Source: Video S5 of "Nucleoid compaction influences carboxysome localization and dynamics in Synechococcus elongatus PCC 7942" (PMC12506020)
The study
The authors ask how the compaction state of the nucleoid (the bacterial chromosome mass) affects the positioning of carboxysomes, the carbon-fixing protein compartments, in the rod-shaped Synechococcus elongatus PCC 7942. Carboxysomes are positioned by a two-protein system: McdA, a ParA-family ATPase that binds nucleoid DNA when bound to ATP, and its partner McdB, which sits on carboxysomes.

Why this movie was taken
Exponentially growing cells were treated with the gyrase inhibitor ciprofloxacin (50 µM for 4 hours in the paper's methods), used to compact the nucleoid, then imaged live on agarose pads by widefield fluorescence. McdA is tagged with mNeonGreen at its native locus. There are three panels of the same field. The colours are not labelled in the frames; from the paper's colour scheme, left (yellow) is probably mNG-McdA, middle (magenta) DAPI-stained DNA, and right their merge. There are 21 frames; the frame interval is not stated for this file. A white scale bar is shown, probably 2 µm as in the figures.

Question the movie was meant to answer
Where is McdA relative to the nucleoid in ciprofloxacin-treated cells, and does its distribution change over time?

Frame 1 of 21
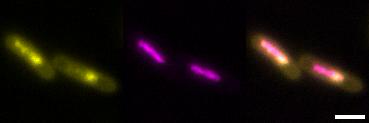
These are two rod-shaped *Synechococcus elongatus* cells lying nearly end to end, and in both, McdA is already concentrated on a compacted chromosome mass. From other work, ATP-bound McdA dimers bind DNA without sequence preference, and McdB on carboxysomes triggers ATP hydrolysis and release. Released McdA must recharge before rebinding, so carboxysomes deplete McdA locally and move toward more of it, which spaces them along the nucleoid. Ciprofloxacin blocks gyrase and, as used here, shrinks that DNA track. The movie asks whether McdA stays on the smaller track and whether it still redistributes.

The DAPI-stained DNA forms a narrow central rod in each cell, leaving DNA-poor cytoplasm at both ends. McdA follows this rod but not evenly: it peaks near one nucleoid end, the end facing the neighbour in one cell and the end facing away from it in the other. A patchy, weaker McdA signal covers the rest of the DNA. This asymmetry could be one moment of the McdA oscillation known in untreated cells, or a fixed accumulation; one frame cannot tell. Dim signal in the DNA-poor ends is probably unbound McdA plus thylakoid autofluorescence. Carboxysomes and McdB are unlabelled, so their positions are unknown.

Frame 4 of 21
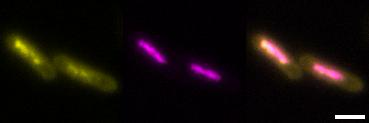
McdA is redistributing along a nucleoid that itself barely moves, so the end-accumulation in the first frame was not fixed. In the cell whose McdA peaked toward its neighbour, that peak persists briefly, then McdA evens out along the DNA and becomes strongest at the opposite nucleoid end. Bleaching or focus drift would not readily produce this gain while the DAPI-stained rod stays the same. In the other cell, the outer-end peak weakens at once, McdA breaks into several weak patches, and the signal now lies mostly over the middle and neighbour-facing part of the nucleoid. Both cells even out in the same frame and both now lean away from their starting end, so their timing cannot yet be told apart; this may be coincidence.

Probably McdB on carboxysomes is stimulating McdA release where McdA was dense, and recharged McdA is rebinding DNA elsewhere. The DNA-poor ends stay dim, so compaction appears to confine this exchange without stopping it. One shift does not yet establish oscillation; a return would.

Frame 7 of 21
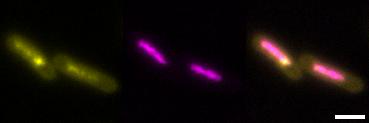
McdA has returned to the nucleoid end facing the neighbour in the first cell, completing one round trip and supporting oscillation rather than a single relocation. McdA first gathers into a tighter peak at the outer end; then both ends are bright with a dimmer middle, and finally the outer peak collapses as the neighbour-facing one brightens. One end filling while the other empties fits McdA leaving the DNA, diffusing and rebinding at the far end better than a dense cluster sliding along the track, although fast movement between frames could be missed. The cycle spans about six frames; its duration is unknown.

The second cell does not return: McdA patches shuffle over the middle and neighbour-facing part of its nucleoid, and the outer part, where McdA began, holds only about a fifth of the DNA-associated signal. The cells have therefore fallen out of step. The second cell carries less McdA signal on its DNA, which may matter; carboxysome placement cannot be judged here. Both DNA rods hold their shape and place, so McdA is moving over an essentially static, compacted track, and the peaks stay within it.

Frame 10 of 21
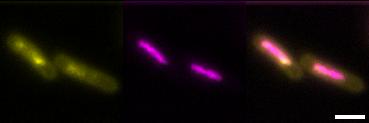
McdA in the first cell finishes gathering at the nucleoid end facing the neighbour, then begins to spread back along the DNA. The peak is tightest just after the last note, when the rest of the nucleoid is at its dimmest. It then broadens inward, and by now a second, weaker patch has appeared near the outer end while the original peak has faded but still dominates. This resembles the earlier sequence, in which the far end refilled before the old peak collapsed, so a second outward switch has probably begun but is not complete. McdA probably leaves the dense end gradually and rebinds wherever McdB-driven release is weakest.

In the second cell, McdA first evens out toward mid-nucleoid, then settles on the neighbour-facing part, which by now holds about half of the DNA-associated signal, roughly three times the outer part. McdA began at the outer end, so this is a sustained reversal; without a return it is not yet an oscillation. Both DNA rods stay in place, and no McdA peak forms in the DNA-poor ends, so the compacted nucleoid still sets the limits of McdA's movement.

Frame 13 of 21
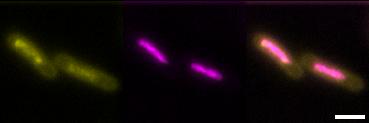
McdA in the first cell is making its second outward switch, this time by spreading along the chromosome before regathering. The neighbour-facing peak breaks into patches over the nucleoid, McdA then covers the DNA almost evenly, and by now it has built up again at the outer end while a small peak remains at the neighbour-facing end. The outer end has only just gained the advantage, so the switch is incomplete. The nearly even stage argues against one dense cluster travelling along the track. More likely, many McdA molecules are released and rebind at scattered DNA sites, until McdB-driven release again leaves one region richer.

The second cell's McdA shifts too: its neighbour-facing patch is joined by one near mid-nucleoid, which briefly dominates before the signal evens out. McdA therefore exchanges here as well, but without reaching a clear opposite end. Both DAPI-stained rods are unchanged, so nucleoid movement cannot explain either redistribution.

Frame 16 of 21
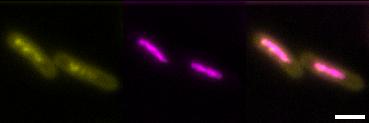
McdA in the first cell stalls in its second outward switch: instead of consolidating at the outer end, it spreads into several patches along the chromosome. The outer end loses its slight lead, a patch near the neighbour-facing end is briefly the brightest, and by now a row of spots runs from the outer end through mid-nucleoid and beyond, leaving the outer half only slightly richer. The spots are roughly evenly placed, which is suggestive, but they reshuffle between frames. The first round trip stands, but the cycle now looks irregular. Perhaps several carboxysomes are stimulating release at different sites, so no single end wins, though they cannot be seen.

The second cell becomes polarised again. McdA, nearly even at the last note, quickly gathers in the neighbour-facing part of its nucleoid and stays there for three frames while the rest remains dimmer. That part again holds about half of the DNA-associated signal, as it did before McdA evened out, so McdA has come back to the same region. Both DNA rods hold still, and the peaks remain on them, so McdA still exchanges within the compacted track.

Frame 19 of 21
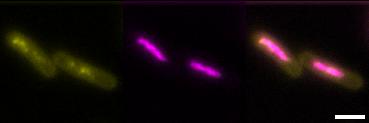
McdA in the first cell becomes concentrated at the outer end of its chromosome, completing the second outward switch after the patchy delay. The row of spots first blurs into a broad band, the outer end then takes the lead while a patch lingers toward the neighbour-facing end, and finally that patch fades. The outer end gains its lead mainly because the rest empties: the outer part keeps its brightness while the neighbour-facing part loses about half of its signal. The other cell keeps nearly all of its DNA-associated signal meanwhile, so general fading does not explain the loss. McdA therefore still alternates between ends, but irregularly. McdB-driven release has probably come to outpace rebinding along the rest of the DNA.

McdA in the second cell leaves the neighbour-facing part and concentrates in a tight spot near mid-nucleoid. The new spot appears while the old patch is still visible, which favours release and rebinding over a sliding cluster. It dominates for three frames, and a weaker neighbour-facing spot is present again by the end. This is a real relocation, though still not end to end. Both DNA rods keep their shape, and McdA stays on them.

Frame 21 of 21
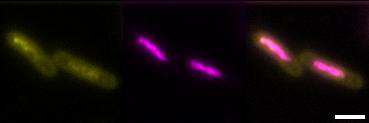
McdA in the second cell disperses along its chromosome: the mid-nucleoid spot and its weaker partner dissolve within one frame into a broad band, slightly stronger from mid-nucleoid toward the outer end, and stay diffuse in the last frame. The first cell's McdA keeps its peak at the outer nucleoid end, so focus drift or bleaching across the field is an unlikely cause. From that peak McdA also extends inward and refills mid-nucleoid through the last frame, but the neighbour-facing end stays depleted, so no return switch is seen. Probably McdA in the second cell is being released from its dense patch and rebinding over much of the DNA.

Across the movie, McdA peaks stay on the compacted nucleoid yet keep redistributing: irregular end-to-end alternation in one cell, less ordered relocation in the other. The DAPI-stained rods barely change, so McdA keeps cycling on a compacted track. Whether the rhythm is altered cannot be judged without the frame interval and matched untreated cells, nor can any effect on the unlabelled carboxysomes.

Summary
McdA binds the chromosome in its ATP-bound form. From other work, McdB on carboxysomes triggers its release, and recharged McdA rebinds elsewhere, making shifting gradients that position carboxysomes (PMC6328274). Here ciprofloxacin-treated cells carry a compact, nearly static DNA rod, about half the cell's length, and McdA keeps redistributing over it. Times are frame numbers because the interval is unknown.

In the first cell, McdA starts near the nucleoid end facing its neighbour (frame 1), reaches the outer end by frame 4 and returns by frame 7, tightest at frame 8. It then spreads, leans slightly outward at frame 13, breaks into spots at frame 16 and is concentrated at the outer end by frames 19 to 21, mainly because the rest empties. In the second cell, McdA leaves the outer end and by frames 5 to 11 lies mostly in the neighbour-facing and middle parts. It evens out (frame 13), regathers in the neighbour-facing part (frames 14 to 16), then near mid-nucleoid (frames 17 to 19), and is diffuse by frame 21. New patches often appear before the old one disappears, which suggests release and rebinding rather than a sliding cluster.

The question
McdA is enriched on the compacted nucleoid, and its distribution changes repeatedly. The movie answers both points clearly for these two cells: concentrated McdA overlies DNA in frames 1, 7, 13, 16 and 19, while the ends without DNA stay dimmer. The first cell alternates irregularly between nucleoid ends (frames 1, 4, 7 and 19); the second reverses once, then relocates without a clear return to the outer end (frames 1, 10, 16, 18 and 21).

The movie answers only partly whether compaction alters the dynamics, because the frame interval is not given. In the paper's movie of exponential cells (Video S3), McdA swings between ends in four of the five whole cells and only fluctuates in one, so persistence of cycling after treatment is clear but a change in rhythm is not. McdA here does not become evenly diffuse as in the stationary-phase movie (Video S4). Channel identities are inferred, and McdA's signal on the DNA drops by about a third over the movie, at least partly from bleaching. Widefield blur and autofluorescence prevent exclusion of some unbound McdA outside the DNA.

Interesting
First, the two neighbours behave differently under the same treatment. Carboxysome number or placement, or McdA level, may set the pattern; the second cell has less McdA signal on its DNA. The difference is clear, but its cause is a guess, and Video S3 shows that cells also differ from one another there. Imaging labelled McdB or RuBisCO with McdA in many treated cells would test it.

Second, McdA passes through nearly even and multi-spot stages between end peaks (frames 13 and 16). The spots move while the DNA pattern stays fixed, so they are not simply DNA-dense patches. Several carboxysomes may be competing as release sites, or the weakest spots may be noise. I am moderately sure of the spots and unsure of their meaning. Faster, higher-resolution imaging with labelled carboxysomes, and a McdB deletion, would help.

Third, the signal in the DNA-poor ends may be largely thylakoid autofluorescence. It fades by about 12 to 25% over the movie where the nucleoid signal fades by about a third, and it is flat across the cell width, with at most a faint rim in the first cell's neighbour-facing end (frame 21). A steady background would do this, leaving little free McdA in the cytoplasm. My confidence is moderate. Untagged cells imaged identically would reveal the background, and single-molecule tracking would measure the unbound fraction.

